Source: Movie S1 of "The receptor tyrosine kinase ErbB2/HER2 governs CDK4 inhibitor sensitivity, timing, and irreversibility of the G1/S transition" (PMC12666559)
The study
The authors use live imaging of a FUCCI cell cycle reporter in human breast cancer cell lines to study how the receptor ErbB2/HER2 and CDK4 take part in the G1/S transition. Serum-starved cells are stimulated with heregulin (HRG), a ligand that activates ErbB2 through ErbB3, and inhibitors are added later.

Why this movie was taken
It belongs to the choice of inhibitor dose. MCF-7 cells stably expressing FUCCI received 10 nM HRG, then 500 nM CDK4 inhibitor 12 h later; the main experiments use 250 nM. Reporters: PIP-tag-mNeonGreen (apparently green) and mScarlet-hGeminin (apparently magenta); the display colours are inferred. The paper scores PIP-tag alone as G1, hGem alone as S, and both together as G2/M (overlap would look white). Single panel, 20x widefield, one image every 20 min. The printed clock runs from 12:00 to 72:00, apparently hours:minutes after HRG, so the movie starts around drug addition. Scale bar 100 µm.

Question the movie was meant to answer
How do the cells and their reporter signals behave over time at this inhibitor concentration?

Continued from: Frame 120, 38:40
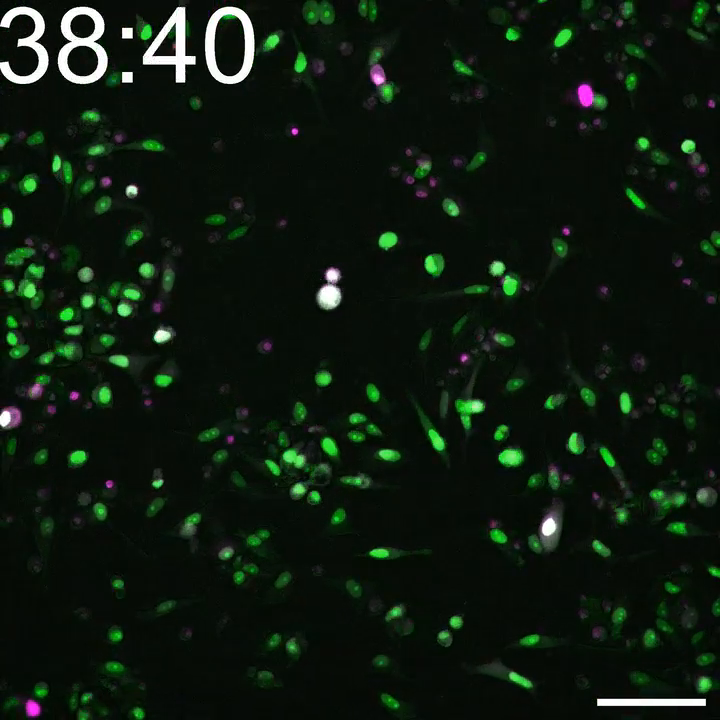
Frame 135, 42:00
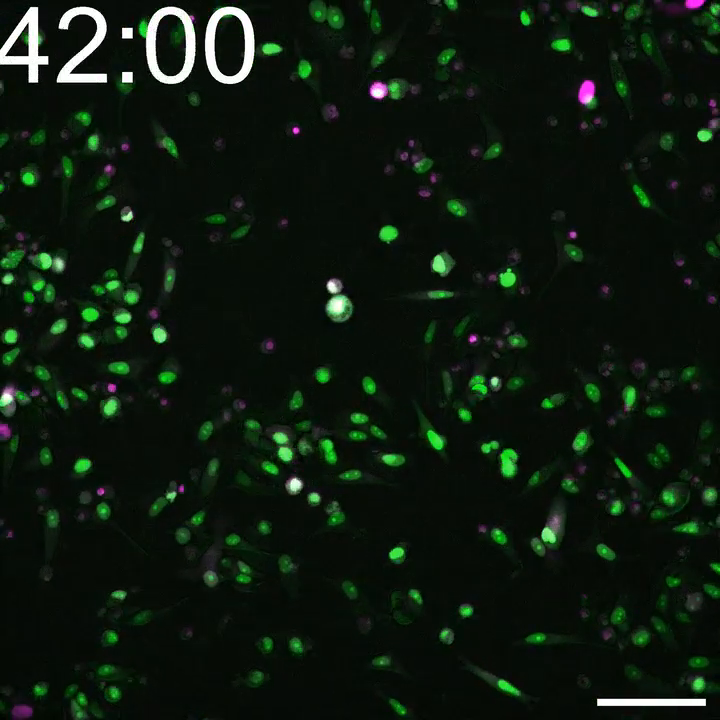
Reversion toward a G1-like state now reaches cells that had held high Geminin longest. The Geminin-filled cell in the right-hand group loses about half of its nuclear Geminin gradually between 38:40 and 42:00, with PIP-tag steady and no division, while its cell body keeps a faint mixed signal. Cdh1 is largely nuclear in other work, so cytoplasmic Geminin may be escaping destruction. The large round body above the central island shifts at a similar pace, although its ring-like, uneven interior by 42:00 could mean vacuolation or decline instead.

The top-right Geminin-only nucleus stays bright, so its APC/C-Cdh1 probably remains off; about 26 hours after it appeared, it is in an extremely slow or stalled S phase, or a G2 in which PIP-tag has not recovered. Not every cell loses Geminin: a round cell at the central island's lower edge becomes more strongly double-positive, and one near the top centre rounds and brightens. Neither divides, and given earlier losses, death may follow.

The wave of cell loss has eased, with live nuclei steady near 235. The left island keeps rearranging, with one PIP-tag-positive cell stretching into a spindle, so motility persists.

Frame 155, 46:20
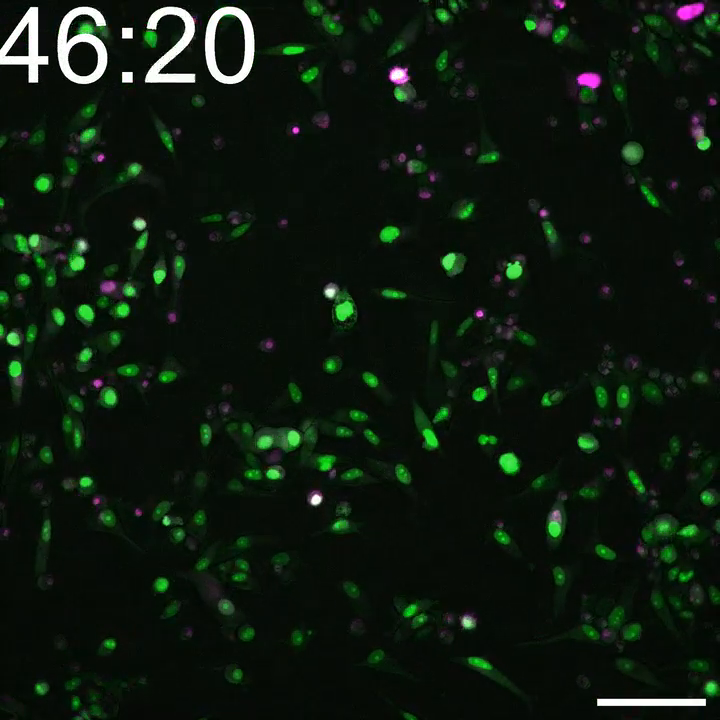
The CDK4-inhibited population remains mostly PIP-tag-dominant, with no wave of S-phase entry and no resolved division. The bright double-positive cell at the central island's lower edge, where I suggested death might follow, instead loses much of its Geminin between about 43:20 and 44:40 and survives undivided, so APC/C-Cdh1 can probably still be reactivated late.

In the left island, one nucleus does the opposite: it pales from PIP-tag-rich through mixed by 45:40 to Geminin-only by 46:20. PIP-tag destruction at replicating DNA would look like this, making it a candidate S-phase entrant, but dying cells have mimicked it before.

Beside the central island and near the bottom centre, small compact cells become bright for both reporters, perhaps condensing before death. Toward the upper right, a cell rounds by 44:00 with diffuse PIP-tag and stays undivided for over two hours, so detachment, dying or stalled mitosis are possible. The large body above the central island now shows a compact PIP-tag-rich nucleus within grainy cytoplasm, favouring vacuolation. The top-right nucleus remains Geminin-only, still in a very slow or stalled S phase or G2.

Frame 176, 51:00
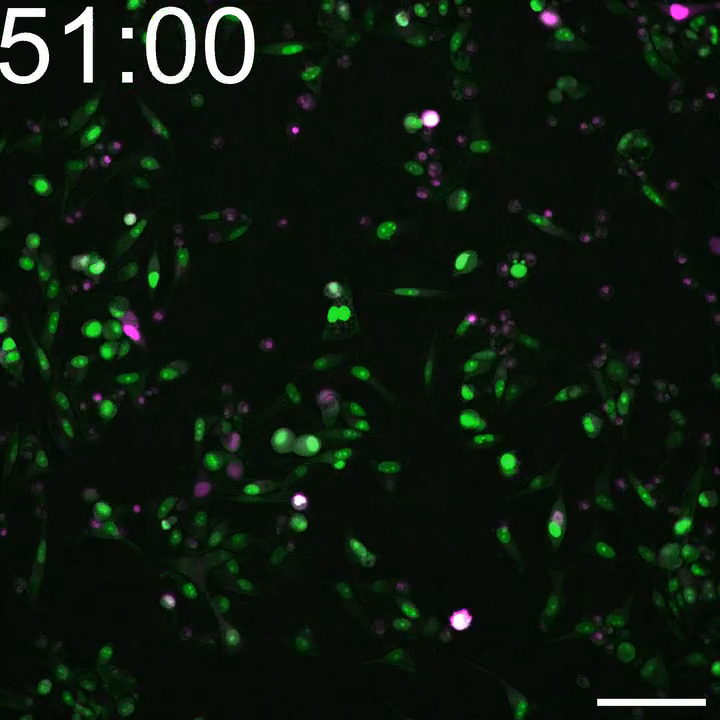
A few cells now appear to be escaping the G1-like arrest, so "no S-phase entry" no longer describes every island. In the left island, the candidate entrant strengthens its Geminin by 48:00 and stays intact without PIP-tag to 51:00, which favours replication over dying. In the central island, three nuclei become weakly Geminin-only in turn: one is faint by 46:20, another changes from pale mixed signal by 48:00, and the third follows after 49:20. CRL4-Cdt2 is probably destroying their PIP-tag at replicating DNA. CDK2 bypassing CDK4, known in other CDK4/6-inhibited cells (PMC7576148), or fading drug could explain this, but most cells stay PIP-tag-dominant.

The long-lived top-right Geminin-only cell finally divides. After about 33 hours in that state it rounds into a smooth disc at 49:00, loses its Geminin by 50:20, and extra pale PIP-tag-positive bodies appear beside the one that was already there. Its S phase was therefore extremely slow, or followed by a long G2 with little PIP-tag return, rather than permanently arrested.

The touching round pair in the central island comes from neighbouring nuclei already present at 46:20, so contraction explains it better than new mitosis.

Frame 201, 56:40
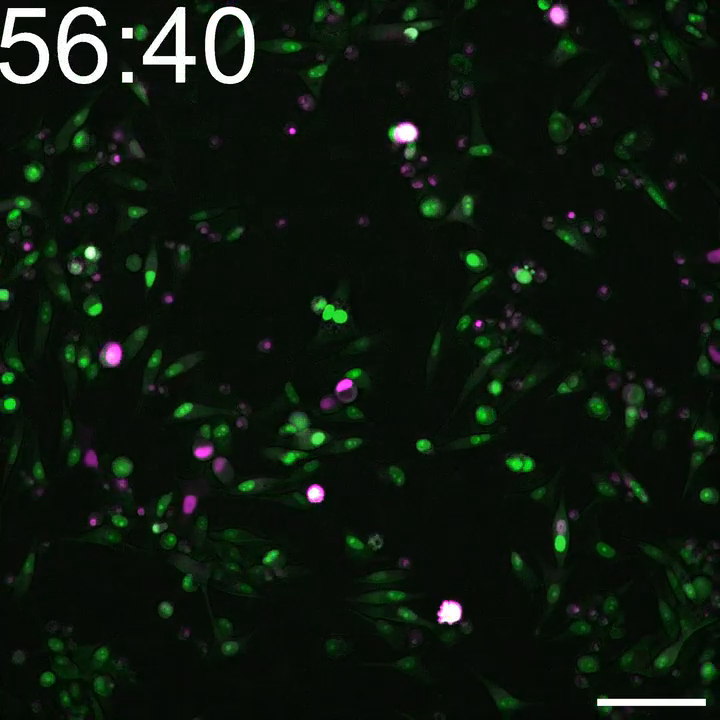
The escape from the G1-like arrest is now firmer: more cells appear to switch off APC/C-Cdh1 and start replicating. The three weakly Geminin-only nuclei in the central island all persist, with Geminin building over hours, as expected for stable accumulation and unlike the sudden collapse of dying cells. A formerly mixed nucleus at that island's upper edge becomes strongly Geminin-positive from 52:00, and another Geminin-only nucleus emerges between the left and central islands by 54:00.

The left-island entrant may have gone furthest. It enlarges, rounds, and looks paler by 55:40 to 56:40, as if PIP-tag were returning. About nine hours after it lost PIP-tag, that fits S phase ending and CRL4-Cdt2 activity falling, although an overlapping neighbour could mimic it. It has not divided.

These are still a small minority; most survivors remain PIP-tag-dominant, so CDK2 bypass or waning inhibition probably helps only some cells. A second Geminin-only cell at the upper edge, near the one that divided, rounds from about 51:40 and loses its signal by 53:40 at the border of the field. Division is possible, but the border hides its fate.

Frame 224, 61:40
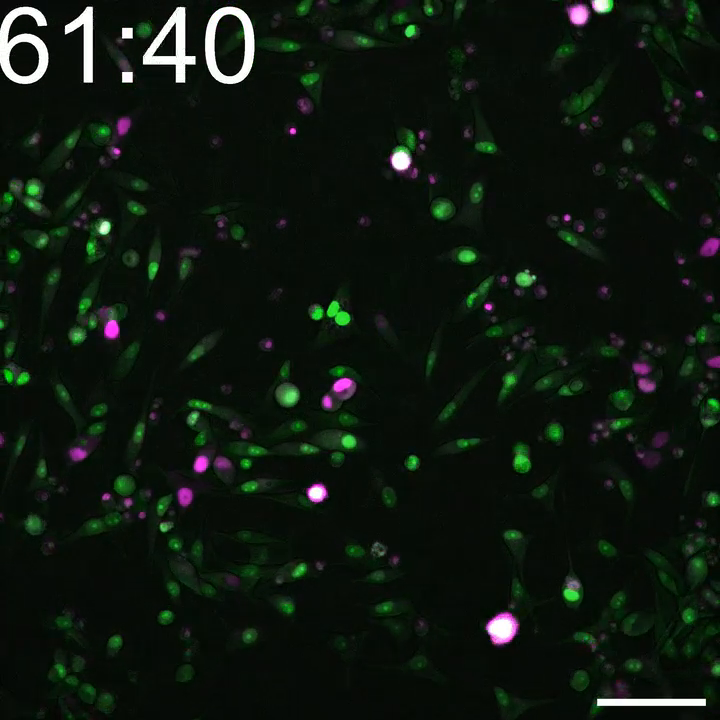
[clock 61:40] Escape from the G1-like arrest is spreading to a region that had shown little of it. On the right side, several faint Geminin-only nuclei emerge around 59:20 to 60:00, and by 61:40 one close pair is distinctly brighter. They are probably new S-phase entrants: fresh daughters would have little Geminin, so the pairing does not show division. At the upper left, a pale nucleus also becomes clearly Geminin-only. Cells near and left of the central island hold Geminin without PIP-tag, consistent with continuing replication.

The left-island entrant never consolidates a PIP-tag return: it elongates, then becomes compact and strongly Geminin-only, so its apparent exit from S phase was probably overlap or changing shape.

The bright double-positive cell near the bottom centre smooths its ragged outline by 59:20, enlarges and moves about 50 µm without dividing. Those dynamics favour a viable cell, perhaps held in G2, over one already fragmenting. Most survivors remain PIP-tag-dominant, so bypass of CDK4 or waning inhibition still helps only a minority.

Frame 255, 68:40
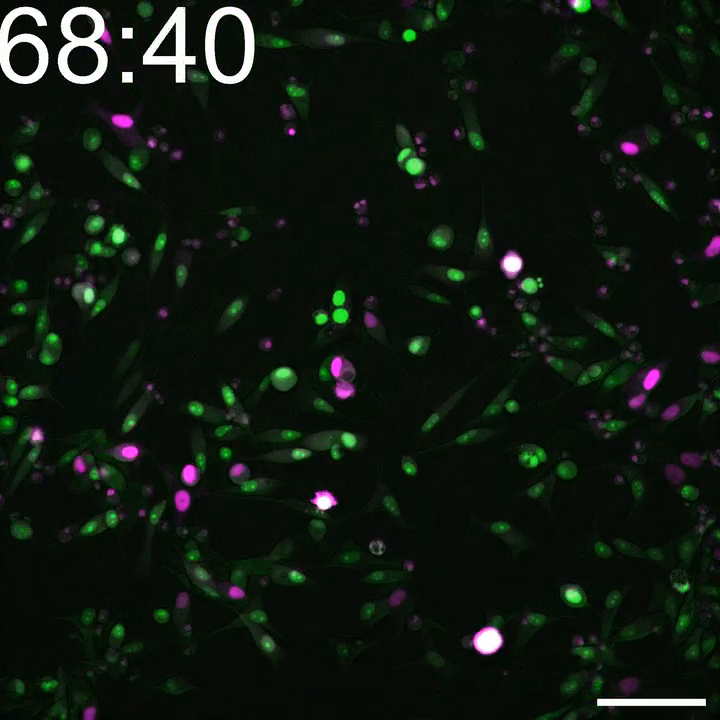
Entry into a Geminin-positive, PIP-tag-negative state keeps spreading while most survivors stay PIP-tag-dominant. Near the upper right, a nucleus is dim at 64:00 and strongly Geminin-only by 66:20, and the right-hand pair brightens, as expected if APC/C-Cdh1 is off and CRL4-Cdt2 is destroying PIP-tag during replication.

Starting S phase does not mean completing it soon. The left-island entrant, first Geminin-only at 46:20, stays so after 22 hours, yet stretches into a spindle and crawls about 115 µm. It is viable but probably replicating slowly or stalled. In the central island, one Geminin-only nucleus is flattened into a crescent beside a round, pale body, perhaps a vacuole or engulfed neighbour.

The bright double-positive cell near the top centre loses about half its Geminin gradually between 64:00 and 68:40 while PIP-tag holds. Two touching round bodies lie there at 68:40, but a PIP-tag-positive neighbour was already present. A decline over hours, unlike the drop within 20 minutes in the dividing cells, favours Geminin destruction without division. The bottom-centre double-positive cell still has not divided.

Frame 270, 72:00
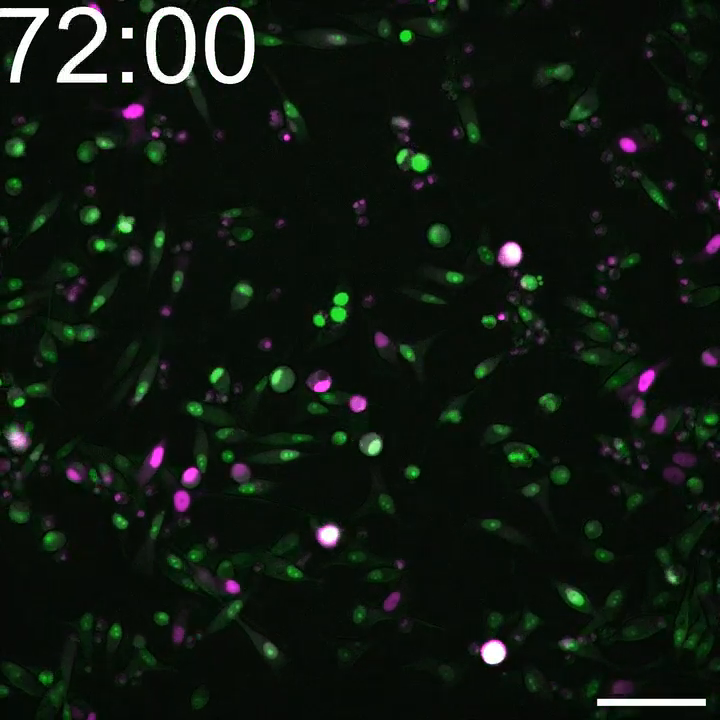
Over the last hours of the movie, the reporter pattern holds: most survivors stay PIP-tag-dominant, and a Geminin-only minority persists in the left and central islands and on the right, without a clear new wave of entrants. In those cells APC/C-Cdh1 probably stays off and CRL4-Cdt2 on, but none visibly completes the cycle.

The three bright double-positive cells remain undivided. The ragged one below the central island smooths its outline while moving about 30 µm, so its surface was probably contracting rather than breaking up; a prolonged G2 state is possible. The touching pair near the top centre persists, one cell with its nucleus pressed to the edge, making recent daughters less likely.

In the central island, two Geminin-only cells part while the crescent nucleus and its pale body turn together, favouring a vacuole or engulfed cell. Rounding remains unreliable for mitosis: a PIP-tag-positive spindle cell rounds around 71:20, while a round one respreads. By 72:00, this dose has left mainly G1-like cells, with losses and incomplete escape; without an untreated control, loss cannot be assigned to the inhibitor.

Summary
Heregulin drives ErbB3–ErbB2 signalling, which, from other work, raises cyclin D–CDK4, inactivates Rb and frees E2F. CRL4-Cdt2 destroys PIP-tag during replication, and APC/C-Cdh1 destroys Geminin in G1. At 12:00 most MCF-7 nuclei carry PIP-tag alone, with roughly ten Geminin-positive. By 22:00 about nine in ten carry both reporters, mostly without a visible S phase or division. Between about 24:00 and 36:00 two things happen together. Many cells die: live nuclei fall from about 310 to 230 and small, Geminin-tinged remnants rise from about 40 to nearly 90, then live numbers level off. Most survivors lose Geminin over one to three hours and return to PIP-tag dominance, probably through APC/C-Cdh1 reactivation. The few early Geminin-only cells either die (25:20–27:00) or round up and divide, probably at 13:00, 16:20, 28:00, 35:00, 38:00 and 50:20. From about 46:20 a new minority turns Geminin-only and grows to about thirty, without a resolved division by 72:00. Surviving cells keep migrating and changing shape.

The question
At 500 nM the population starts G1-like (12:00), becomes mixed (22:00–26:00), loses about a quarter of its cells by 36:00, and ends mainly G1-like with a Geminin-only minority (72:00). Death is abrupt: bright, often rounded double-positive cells lose nearly all of both reporters within 20 minutes, as if the membrane ruptures. This agrees with the authors' caption that this dose induces cell death, and would make it a poor choice for scoring arrest. New S-phase entry is rare for more than a day but not abolished, while cells already past G1 can still finish. The movie cannot show that the inhibitor caused the death or arrest, or that 250 nM is better, because it has no untreated or lower-dose comparison; the companion movie uses another drug. Scoring is also uncertain: the paper's rule would call mixed cells G2/M and dying remnants S phase. Background stays constant and Geminin-only nuclei keep their signal while others fade, so display scaling is unlikely to explain the reversal.

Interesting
1. Geminin rises and falls while PIP-tag persists (18:40–36:00). Cells may inactivate APC/C-Cdh1, then retreat before replicating. In other cells without CDK4/6 activity, APC/C-Cdh1 is inactivated before Rb, reversibly until Rb follows (PMC7576148). I am confident of the reversal and moderately so of the mechanism. Single-cell EdU pulses, phospho-Rb staining and Cdh1 or Emi1 knockdown would test it.

2. Geminin-only cells are extraordinarily slow. One near the top right stays so for about 33 hours, then divides at 50:20; another in the left island remains undivided more than 22 hours after 46:20. CDK2 may bypass CDK4, but prolonged CDK4/6 inhibition is known to lower replisome components and cause replication problems after release (PMC8922273). Confidence is high for the duration and low for the cause. A CDK2 sensor, γH2AX staining and re-dosing would separate bypass, replication stress and drug decay.

3. Many late PIP-tag-positive nuclei contain a compact bright spot, and many cells look larger and more spread (46:20, 72:00). PIP-tag may collect in nucleoli as cells grow without dividing, perhaps approaching senescence. I am fairly unsure, since lower crowding after the deaths also allows spreading. Fibrillarin and senescence-associated β-galactosidase staining, cell-volume measurements and drug washout would test this.

